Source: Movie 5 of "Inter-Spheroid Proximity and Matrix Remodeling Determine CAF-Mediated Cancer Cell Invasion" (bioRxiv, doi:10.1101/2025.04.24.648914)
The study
The authors embed spheroids of MCF7 cells (human luminal A breast cancer line) and of 19TT breast cancer-associated fibroblasts (CAFs) in 3D collagen-I gels, separately or together. They film them to examine how the cells and the surrounding matrix behave over time.

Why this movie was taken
It shows an MCF7 spheroid without CAFs, for comparison with a companion movie of a CAF spheroid in the same kind of gel. No drug treatment is mentioned. Red: mCherry expressed by the MCF7 cells. Green: collagen fibres, imaged by confocal reflection (not a fluorescent label). Single panel, 10x objective. Images were collected every 2 h; the printed clock runs from 0 to 24 h (13 frames). In the study, time zero is about 1 h 10 min after seeding, just after gelation. Whether the movie is a single plane or a projection is not stated. The scale bar is unlabelled; it is probably 100 µm, as in the related figure.

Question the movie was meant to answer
What happens to the MCF7 spheroid and to the arrangement of the collagen fibres around it over 24 h, if anything?

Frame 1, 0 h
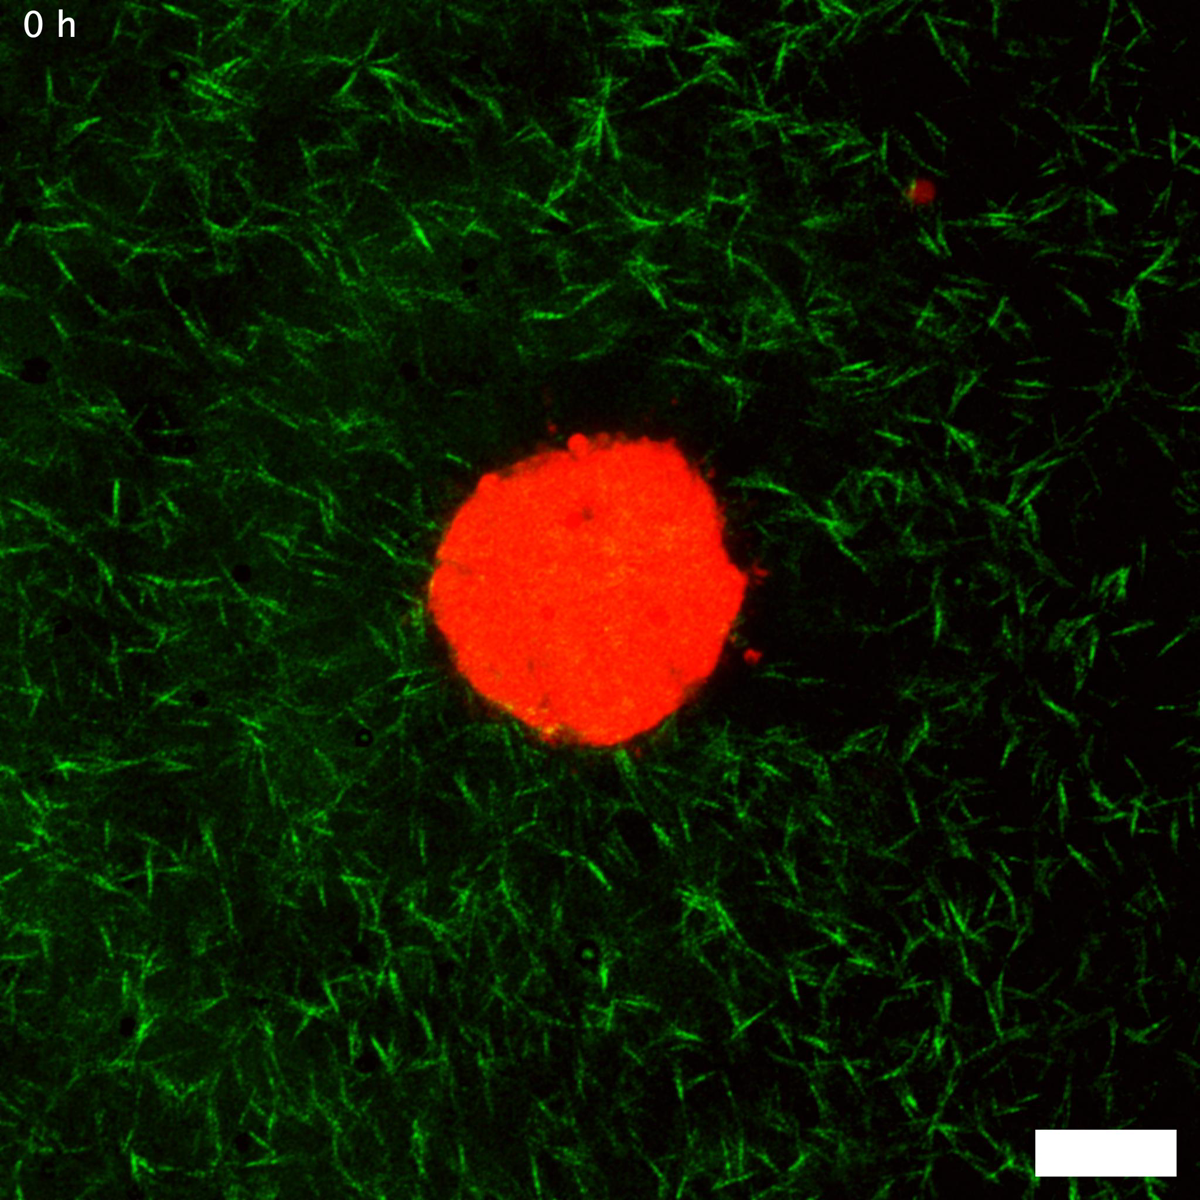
MCF7 cells are luminal epithelial cancer cells that, from other work, hold together through E-cadherin junctions and invade collagen poorly on their own. Here they form a spheroid inside a collagen-I gel whose fibrils have self-assembled into a network that cells can grip through integrins, pull with actomyosin, push aside by growth or cut with proteases. Pulling would be expected to draw fibres inward and align them radially; expansion would press them outward, perhaps laying them along the surface. CAFs are usually strong pullers, so this CAF-free spheroid tests how much the tumour cells do alone.

Just after gelation, the cells are packed into one compact, nearly round mass, about 220 µm across if the bar is 100 µm. The mCherry fills it almost continuously, and its border is smooth apart from a few rounded cells bulging out, with no invading strands. The small mCherry-positive bodies just outside, and one farther off, are probably shed cells or fragments. The collagen forms short fibres and bundles in mixed directions, without a clear radial or circumferential pattern around the whole spheroid. Few fibres show next to its upper and right flanks, which may reflect uneven gelation; reflection also misses steeply tilted fibres, so these gaps need not be empty. This is the baseline.

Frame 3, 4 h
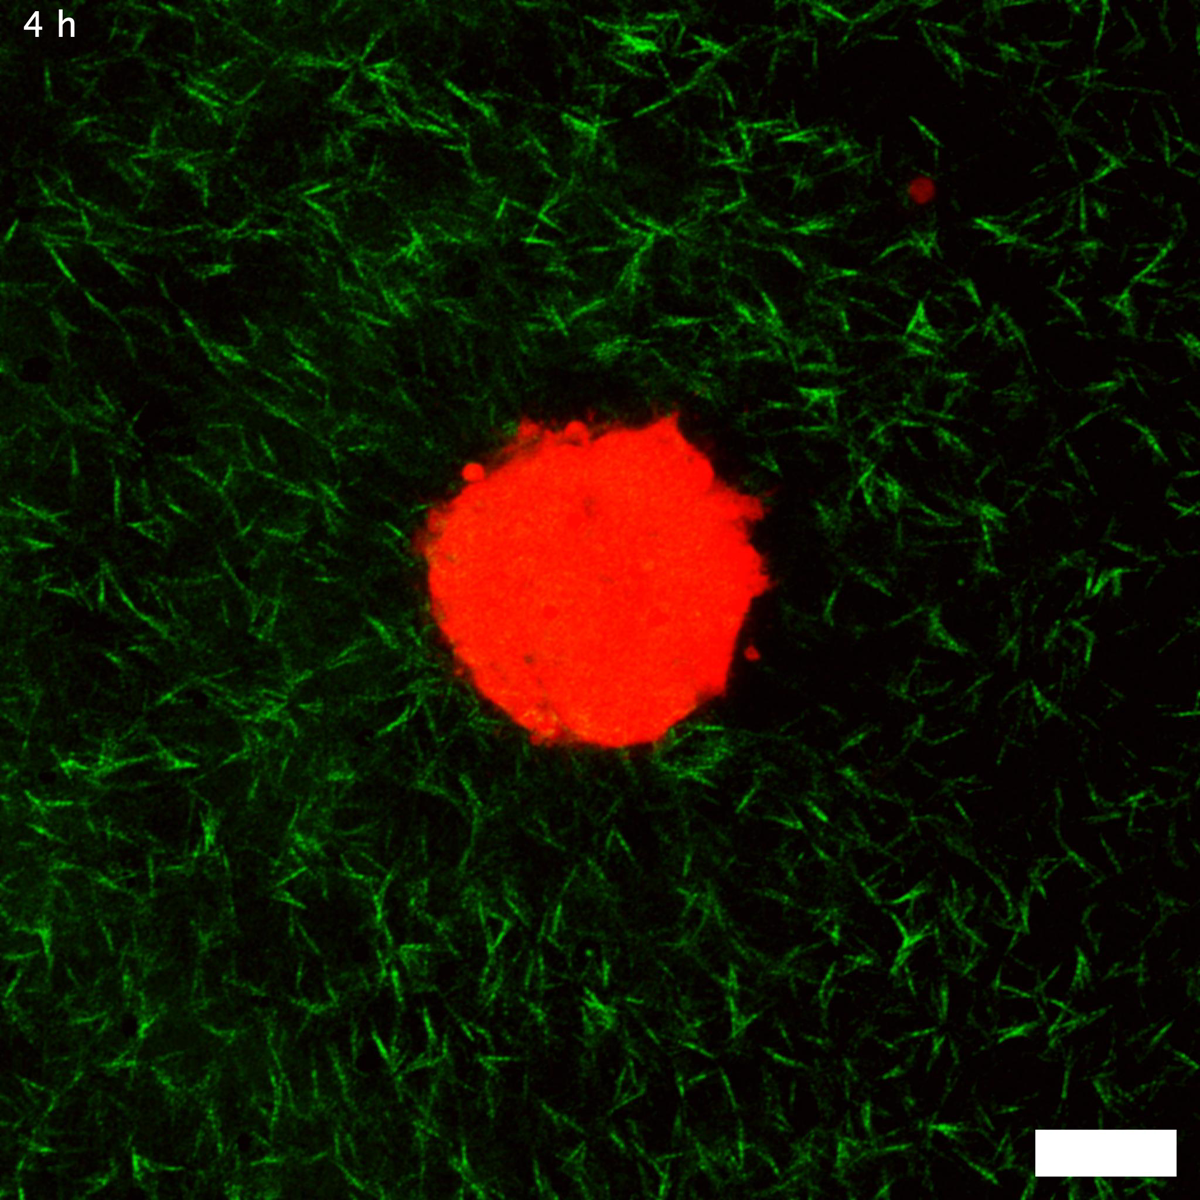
The surface cells are becoming active and the MCF7 mass is starting to expand slightly, while its core stays cohesive. By 2 h a thin process has emerged from the upper right shoulder. By 4 h it is a broader point, and short blunt lobes have joined it along the upper, right and upper left margins; the lower border stays smooth. This is probably actin-driven protrusion and loosening of outer cells, mostly where few fibres are seen. The spheroid widens by roughly 7–8%, more than the few percent expected from division in 4 h, so spreading or relaxation of the mass probably contributes. No cell visibly detaches, and the isolated cell far off stays round.

The expanding mass does not push the collagen outward. Fibres keep mixed directions, and those that can be followed to 2 h lie about 2–4 µm closer to the spheroid on average, then creep inward by less than 1 µm to 4 h. This could be weak pulling. However, much of the fibre pattern, near and far, is replaced by 2 h, including bundles beside the right flank, so gel settling or a focus shift probably accounts for part of that first step.

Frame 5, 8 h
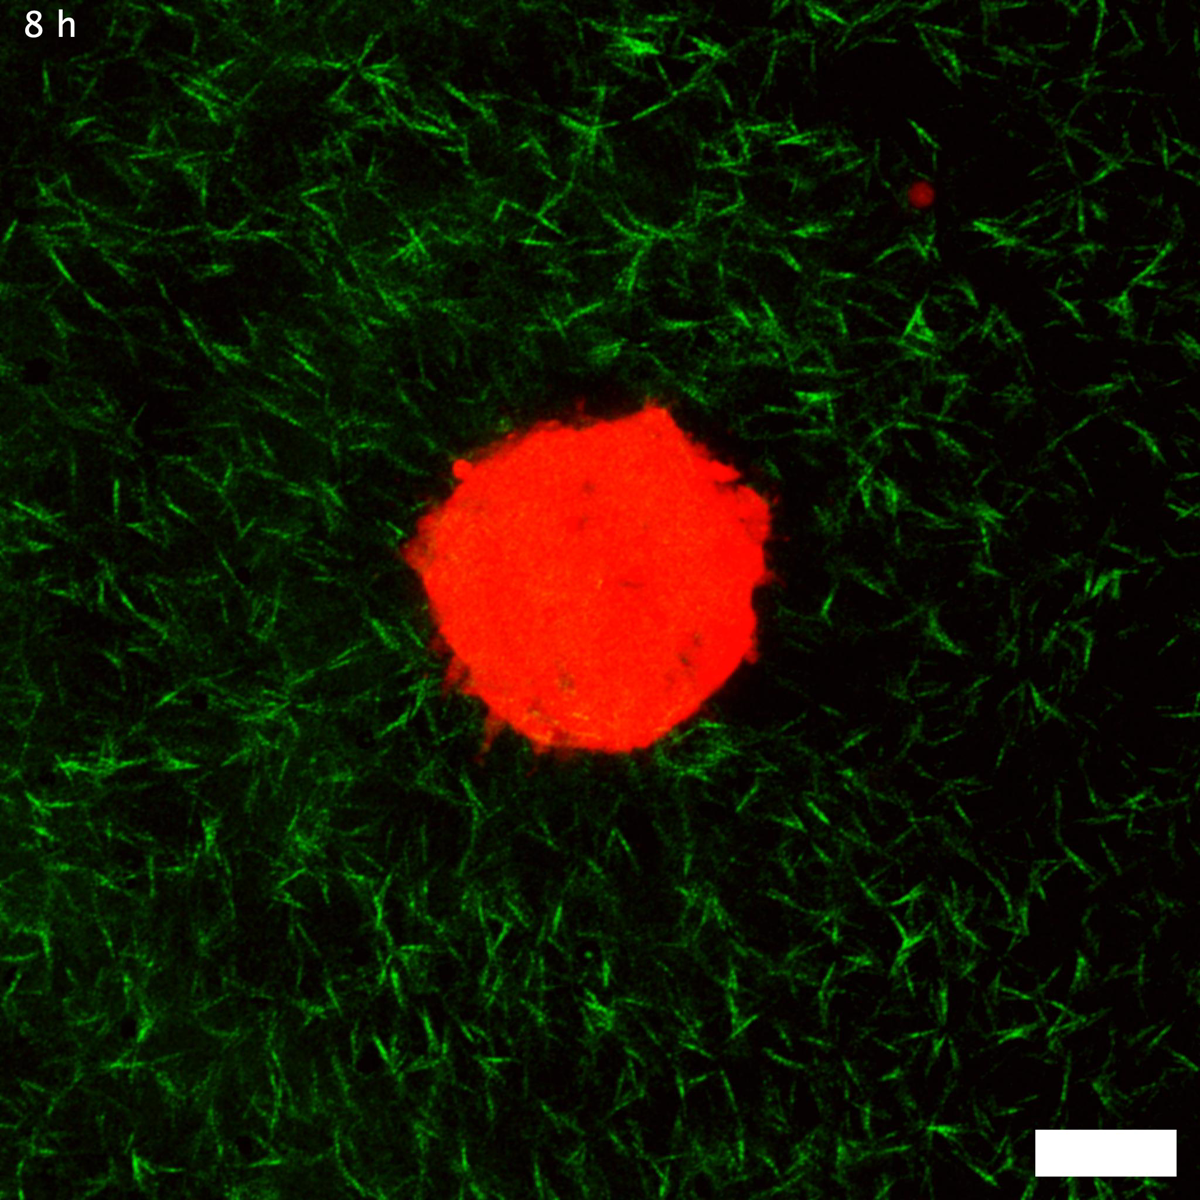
The MCF7 surface cells are now probing the collagen on more sides, while the mass keeps expanding slowly as one cohesive body. By 6 h the left flank has begun to form a pointed lobe, and by 8 h it is longer and several thin, tapered processes project from the lower left, which was smooth before. These enter a fibre-rich region, so sparse collagen is not required for protrusion, as my earlier note might suggest. They are probably actin-driven and may be gripping fibres through integrins; none has become a multicellular strand.

The body widens only by about another 3–5%, partly as the flattened lower right flank fills out and reaches the small body beside it. Spreading plus some division could explain this.

Most fibres, near and far, keep their positions and mixed directions, even beside the new processes. Any traction is therefore too weak or local to reorganise the network visibly, and this stability favours settling or focus shift for the early fibre changes.

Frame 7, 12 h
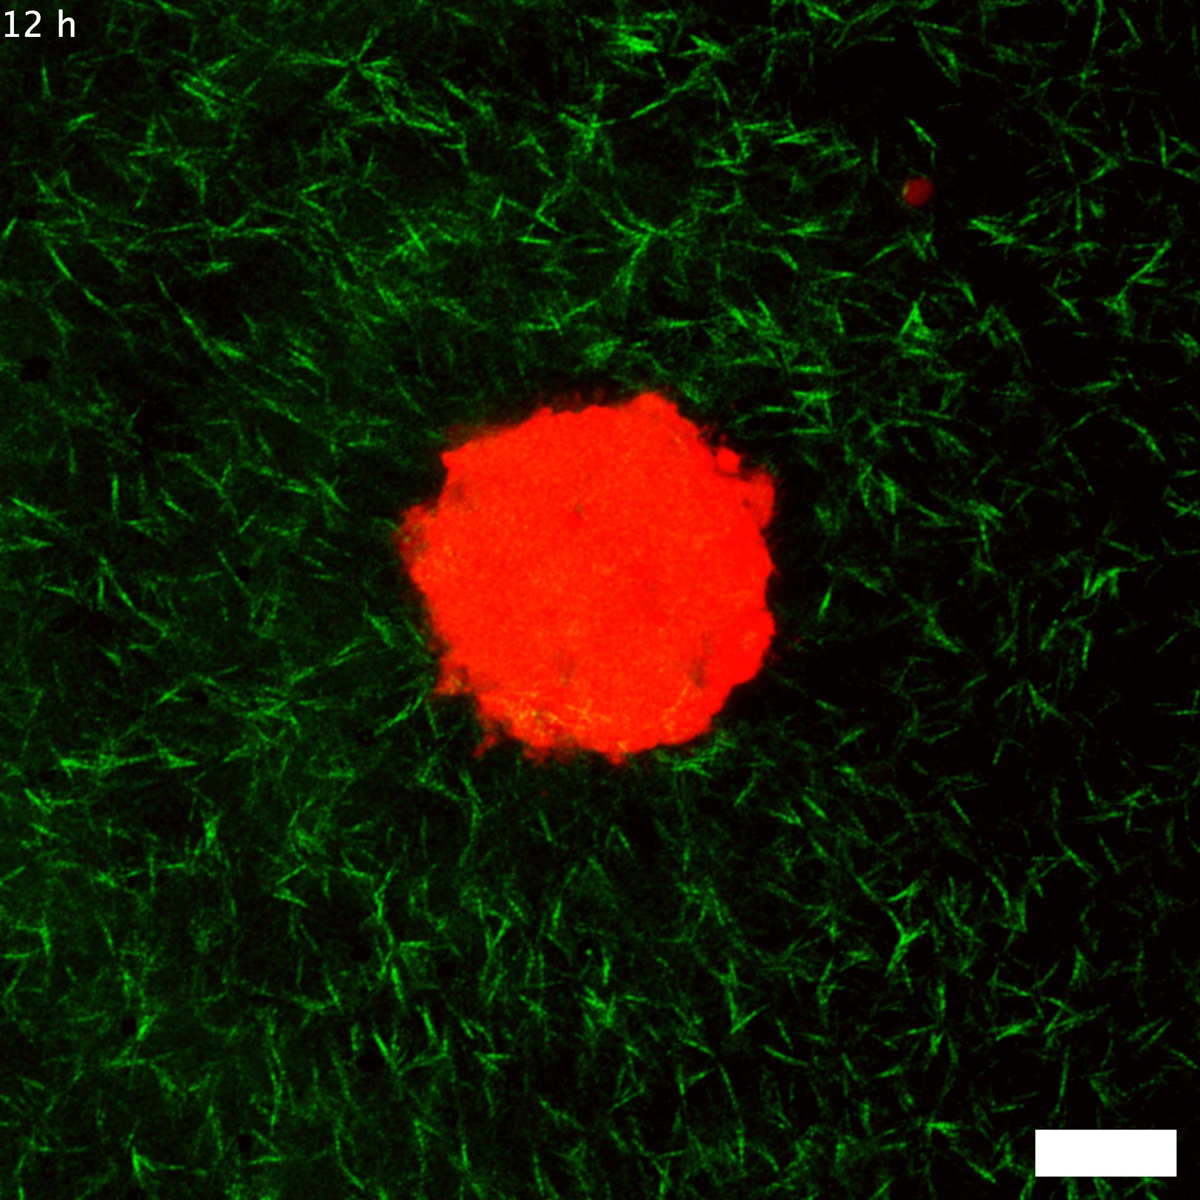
The MCF7 surface cells are remodelling their protrusions without turning them into invasion, and for the first time a local patch of matrix deforms beside them. The point on the upper right shoulder sharpened into a thin spike by 10 h, then was replaced by a blunt, rounded lobe at 12 h. It behaved like an exploratory protrusion that extends and withdraws, or is overtaken by the advancing cell body, rather than a leader strand. The lower left processes have become stubbier and the left lobe broader, while a rounding cell now stands out on the right shoulder, perhaps loosened or dividing. The mass widens by about another 6%, still cohesive, consistent with retained cell–cell adhesion.

Most collagen fibres keep their places and mixed directions. The exception touches the lower right margin: a ring of fibres that was steady from 2 to 8 h loses its spheroid-facing side by 10 h as the border advances into it, leaving a bright band along the border. The cells have probably pressed, pulled or covered these fibres. More fibre-like reflection also overlaps the lower margin from 10 h, which fits spreading over local fibres, though reflection from the cells themselves could contribute.

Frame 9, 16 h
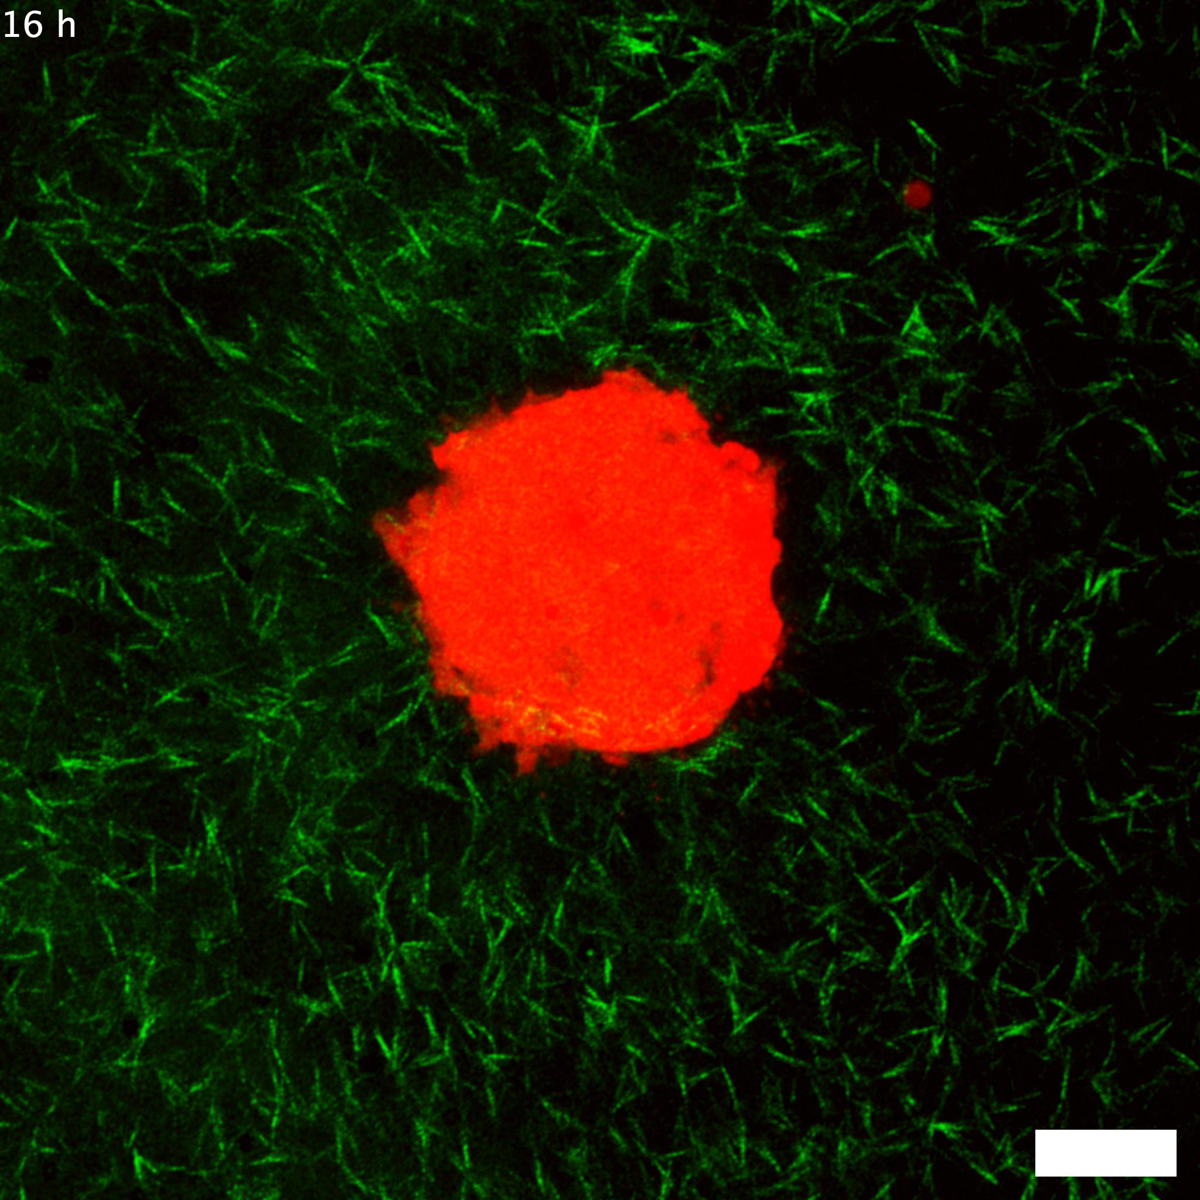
The MCF7 mass is still expanding as one cohesive body, with its fastest local advances at the upper margin and the left lobe. The left lobe frays at 14 h, then becomes a sharp point at 16 h, about 15–20 µm farther out than at 12 h. It has persisted and grown since 6 h, unlike the transient spike, but its base remains broad, so this is probably a few adherent cells edging forward rather than an invading strand. The main body widens only by roughly 3–5%.

On the right shoulder, the protruding cell becomes strikingly round by 14 h, and two rounded bodies lie against the border at 16 h. This favours mitotic rounding and division, though a loose cell settling beside a neighbour would look similar.

Collagen keeps its mixed directions, even as the upper cells approach nearby bundles. The fibre-like reflection within the lower margin persists, strengthening the case for cells overlying or enclosing collagen locally.

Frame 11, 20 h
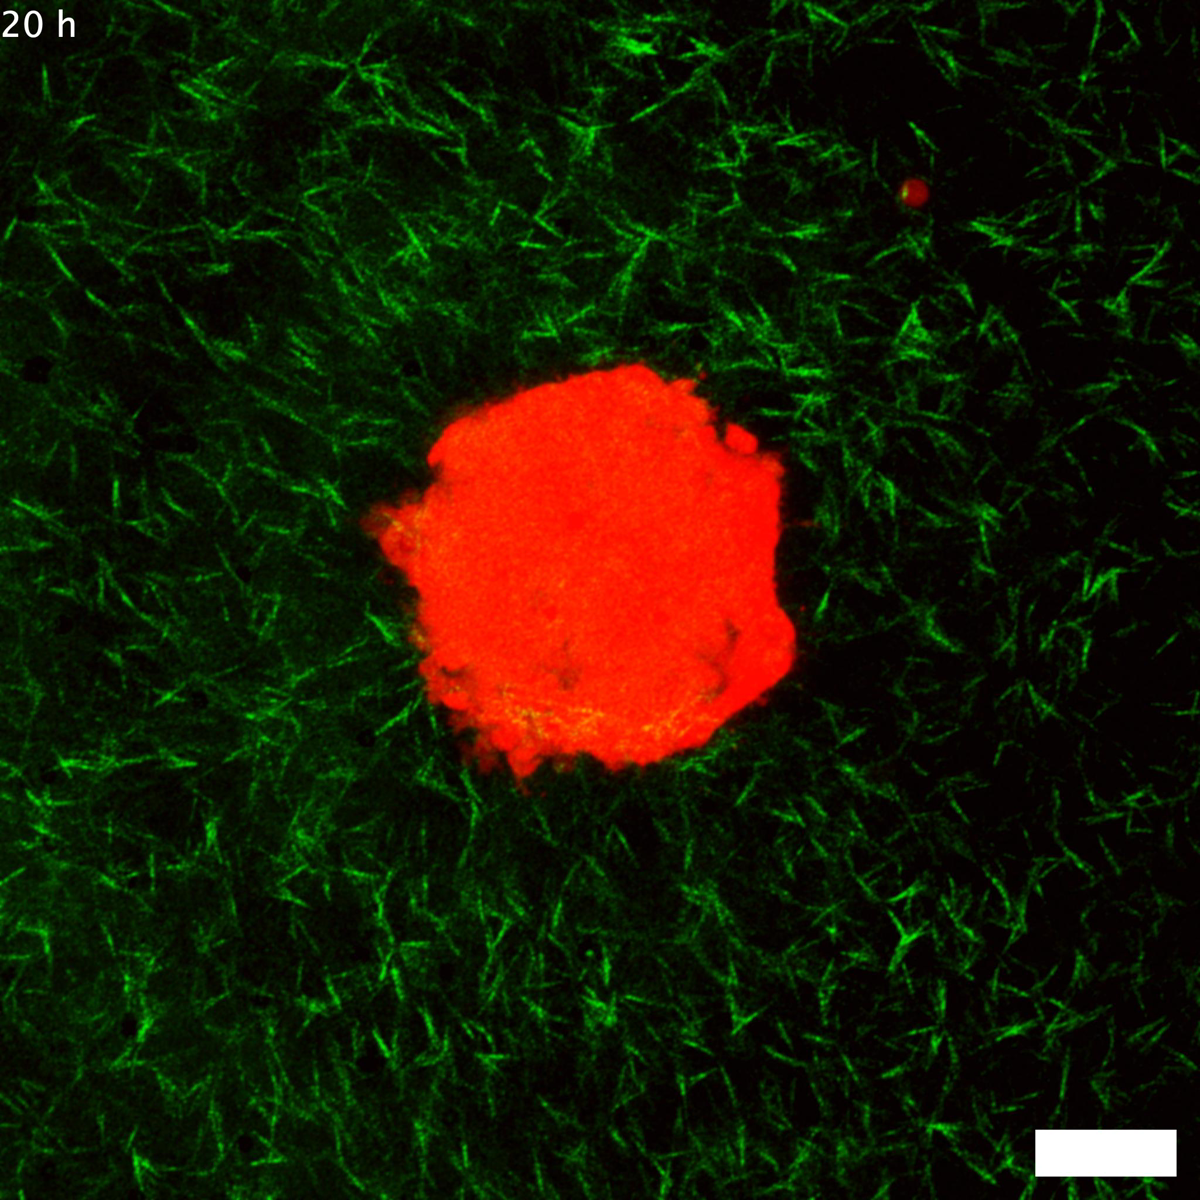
The MCF7 mass keeps expanding slowly and unevenly as individual surface regions push out, but it remains one connected body. The left lobe's faint tip advances about another 8 µm and by 20 h has become a knobbly group with a notch above it, supporting a few adherent cells edging out together; an oblique fibre now lies within its outline. The upper right shoulder fills out by about 10 µm. The lower right flank points outward at 18 h, then rounds into a broad bulge about 8 µm farther out than at 16 h, resembling cell bodies filling in behind a protrusion. The lower left margin grows more ragged, while the upper left smooths, so protrusive activity shifts around the surface.

On the right shoulder, the two bodies settle into one double-humped shape against the border at 18 h; at 20 h a single angular cell stands out beside a deepening cleft. Daughter cells settling after division would look like this, but so would loosely held neighbours rearranging.

Collagen outside keeps its mixed directions, with fibres creeping inward by less than 1 µm. Within the lower margin, fibre-like reflection now forms a longer arc parallel to the border. Cells may be pressing local fibres sideways while spreading over them, although cell reflection could contribute. Clear matrix change stays in this contact zone.

